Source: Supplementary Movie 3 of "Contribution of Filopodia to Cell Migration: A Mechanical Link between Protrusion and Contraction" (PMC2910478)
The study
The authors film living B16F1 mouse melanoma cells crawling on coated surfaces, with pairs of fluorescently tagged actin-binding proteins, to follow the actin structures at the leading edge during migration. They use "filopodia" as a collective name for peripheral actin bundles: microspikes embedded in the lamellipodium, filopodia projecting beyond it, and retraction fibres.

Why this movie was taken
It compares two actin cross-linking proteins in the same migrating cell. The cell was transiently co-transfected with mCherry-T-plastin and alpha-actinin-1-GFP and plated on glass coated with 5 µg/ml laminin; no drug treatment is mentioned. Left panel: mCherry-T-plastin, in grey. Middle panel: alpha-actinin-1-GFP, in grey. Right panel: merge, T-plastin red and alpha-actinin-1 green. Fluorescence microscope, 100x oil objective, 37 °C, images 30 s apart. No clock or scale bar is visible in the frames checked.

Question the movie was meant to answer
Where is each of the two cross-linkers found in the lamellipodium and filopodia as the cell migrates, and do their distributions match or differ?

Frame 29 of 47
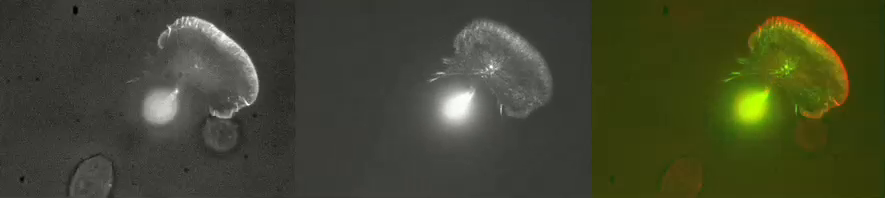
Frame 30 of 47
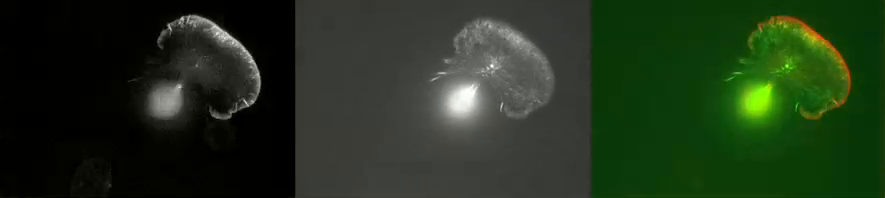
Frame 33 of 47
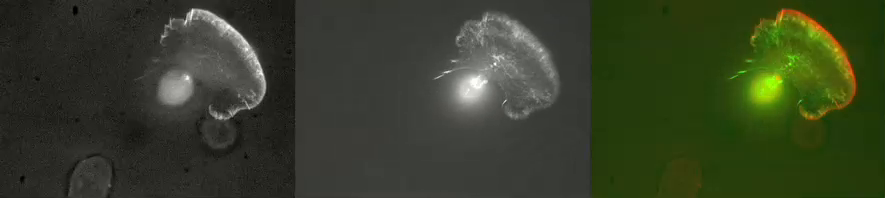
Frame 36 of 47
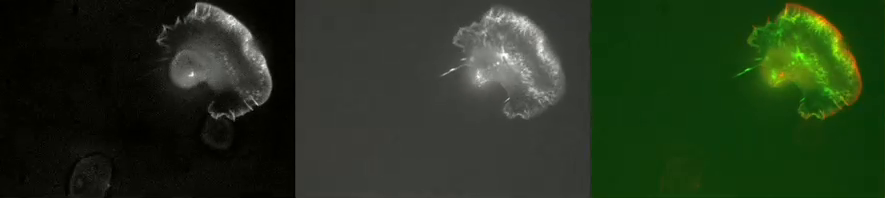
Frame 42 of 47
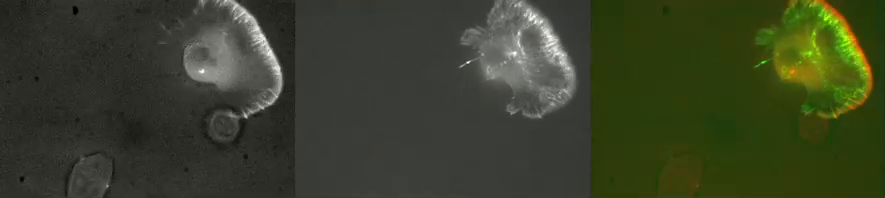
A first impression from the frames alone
Arrival of the body coincides with an abrupt rearrangement of alpha-actinin-1 across the fan and an uneven front. Seen: between frames 33 and 35 the body's out-of-focus glow collapses and alpha-actinin-1, in a channel with stable background, becomes prominent in a spiky band behind the rim and in an arc of short bundles well ahead of the body. The T-plastin rim becomes wavy and both flanks more angular at the same time. Inference: merging may send cytoplasm, pressure or a released cross-linker pool into the flat front. Established: both alpha-actinin-1 and T-plastin are Ca2+-sensitive bundlers, so a Ca2+ or tension transient could affect both, though neither is measured here. A change of focus as the body settles could sharpen bundles, but would not easily change the rim's outline.

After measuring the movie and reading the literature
Cross-linker surge at the front as body arrives
In the one crawling cell filmed, as its lagging rounded body was pulled into its flat front, one actin cross-linker (alpha-actinin-1) built up to about twice its former level behind the front edge over roughly five minutes, while another (T-plastin) rose only briefly and the edge kept advancing; whether the arrival caused this is untested.

This is one event in one cell. No second merger, z-stack, calcium or tension probe, or raw intensity file is available, so cause and mechanism are untested.

The cell begins with its rounded body trailing a flat fan on a thin stalk. The body is reeled in and enters the fan around frames 31-35, its out-of-focus glow collapsing between frames 33 and 35.

The first reader's main point is real. Alpha-actinin-1 in the band behind the leading edge is flat for frames 18-30 (53.4 +/- 1.3), leaves that baseline at frame 32 and roughly doubles by frame 41. All three front sectors rise, and an arc of short bundles appears at frames 33-35, peaks at frame 36 and fades by frame 42. T-plastin in the band rises about 40% and returns, so the alpha-actinin/T-plastin ratio moves from about 0.75 to about 1.4 and stays high. Thickening alone should lift both.

Two parts need correcting. The change is a five-minute ramp that starts slightly before the glow collapses, not a jump. And the outer contour does not become wavy in the sector measured (residuals near 0.3 px), while the edge advances at the same rate. The unevenness lies in the band inside the edge, which moves deeper.

Display scaling is the serious threat, because the brightest pixel is 255 in every frame. It is not the main cause: the lower-flank median stays level and a rear rod dims while the band doubles, and total light falls smoothly. But a rear fibre doubled to frame 36 and the dim plain rose too, so a partial contribution remains possible. The rod broadens after frame 36, so later focus drift does too.

Haze visibly fills the fan behind the arc from frame 34, supporting inflow to the centre; delivery of cross-linker, pressure, tension or calcium to the front is not shown. A milder band rise occurred at frames 3-11 without contact, and a coincident ruffle cannot be excluded. None of five other movies contains an equivalent merger; a small blob absorbed in one was followed by a fall, not a rise.

The source paper reports the static sorting of the two proteins but, in the passages read, not this time course. Its Figure 5a panels, stamped 20.5 and 21.5 minutes, correspond to about frames 42-44, after the merger; that match is inferred. Searches found no paper timing a front cross-linker change to body arrival. Verdict: a real, measurable single-cell event of modest interest, mechanism open.

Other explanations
1. Display autoscale gain change as the bright body disappears: likely present to some degree (maximum pinned at 255; rear fibre and plain also rose), but not the main cause because flank median stayed level and the rod fell while the band doubled, and the ratio of band to these references changed. As whole explanation about 0.07.
2. Focus change: could sharpen the arc, but not easily double 8-px band means over a 10-frame ramp in one channel. Rear rod half-max area is about 9 px in f30-34 and 6-12 px in f35-36, then broadens to 19-35 px in f37-41, so a later focus drift, or a real change of the rod, is possible. My T-plastin edge-sharpness measure failed (NaN). About 0.1 for the arc, 0.05 for the band.
3. Spontaneous ruffle or front cycle coinciding with arrival: both channels brighten in clumps at f35-38 as in ruffling, and a milder earlier rise happened without merger. About 0.35; cannot be excluded with n=1.
4. Delivery of an alpha-actinin pool from the body: haze enters the centre, but the band starts as early as the arc, the plain between stays darker than either, and T-plastin shows no lasting rise. About 0.15, unresolved at 30 s.
5. Ca2+ or membrane-tension transient: not measured; the sustained rise argues against a brief Ca2+ pulse acting alone. About 0.1.
6. Bleaching differences: smooth, so cannot give a change point at f32. Excluded.
(Rivals overlap; values do not sum to 1.)

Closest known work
Nearest, opened: PMC2910478 (source). Same cell; static proximal/distal sorting of the two cross-linkers and, in another cell, cyclic coupling of nuclear displacement with filopodial behaviour. Left as new: the time course in which the alpha-actinin/T-plastin ratio roughly doubles during body arrival, in one cell.
PMC10449835 (opened in part): keratocytes switch speed modes with a deformed 3D lamellipodium; similar idea that lamellipodium structure and cell state are coupled. Differs: another cell, no cross-linkers and, in the passages read, no body merger.
Not opened (abstract openings only): PMC2535565, boundary of lamellipodium and lamella set by new adhesions, a framework for the arc; PMC8478941, alpha-actinin/fascin sorting in vesicles; PMC6863396, membrane tension and rear retraction; PMC10070769, review of Ca2+-dependent cross-linkers.
No retrieved paper described a front cross-linker change timed to body arrival. Searches were limited to open titles and abstracts.

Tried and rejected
Gain step tested with background, total light, rod, fibre and flanks: rejected as main cause, but the fibre and plain rose too, so not fully excluded. Rim waviness: residuals unchanged at about 0.3 px, so the wavy rim is not in the outer contour of the sector measured. Front speed burst: none. Merge panel is the same display-scaled green as the middle panel, so no independent calibration. T-plastin edge sharpness as a focus monitor failed with NaN and is not counted. Frame 14 in the first depth profile was a segmentation failure. Blob absorption in f10 as a replicate: no rise, but geometry differs, so only a weak negative.

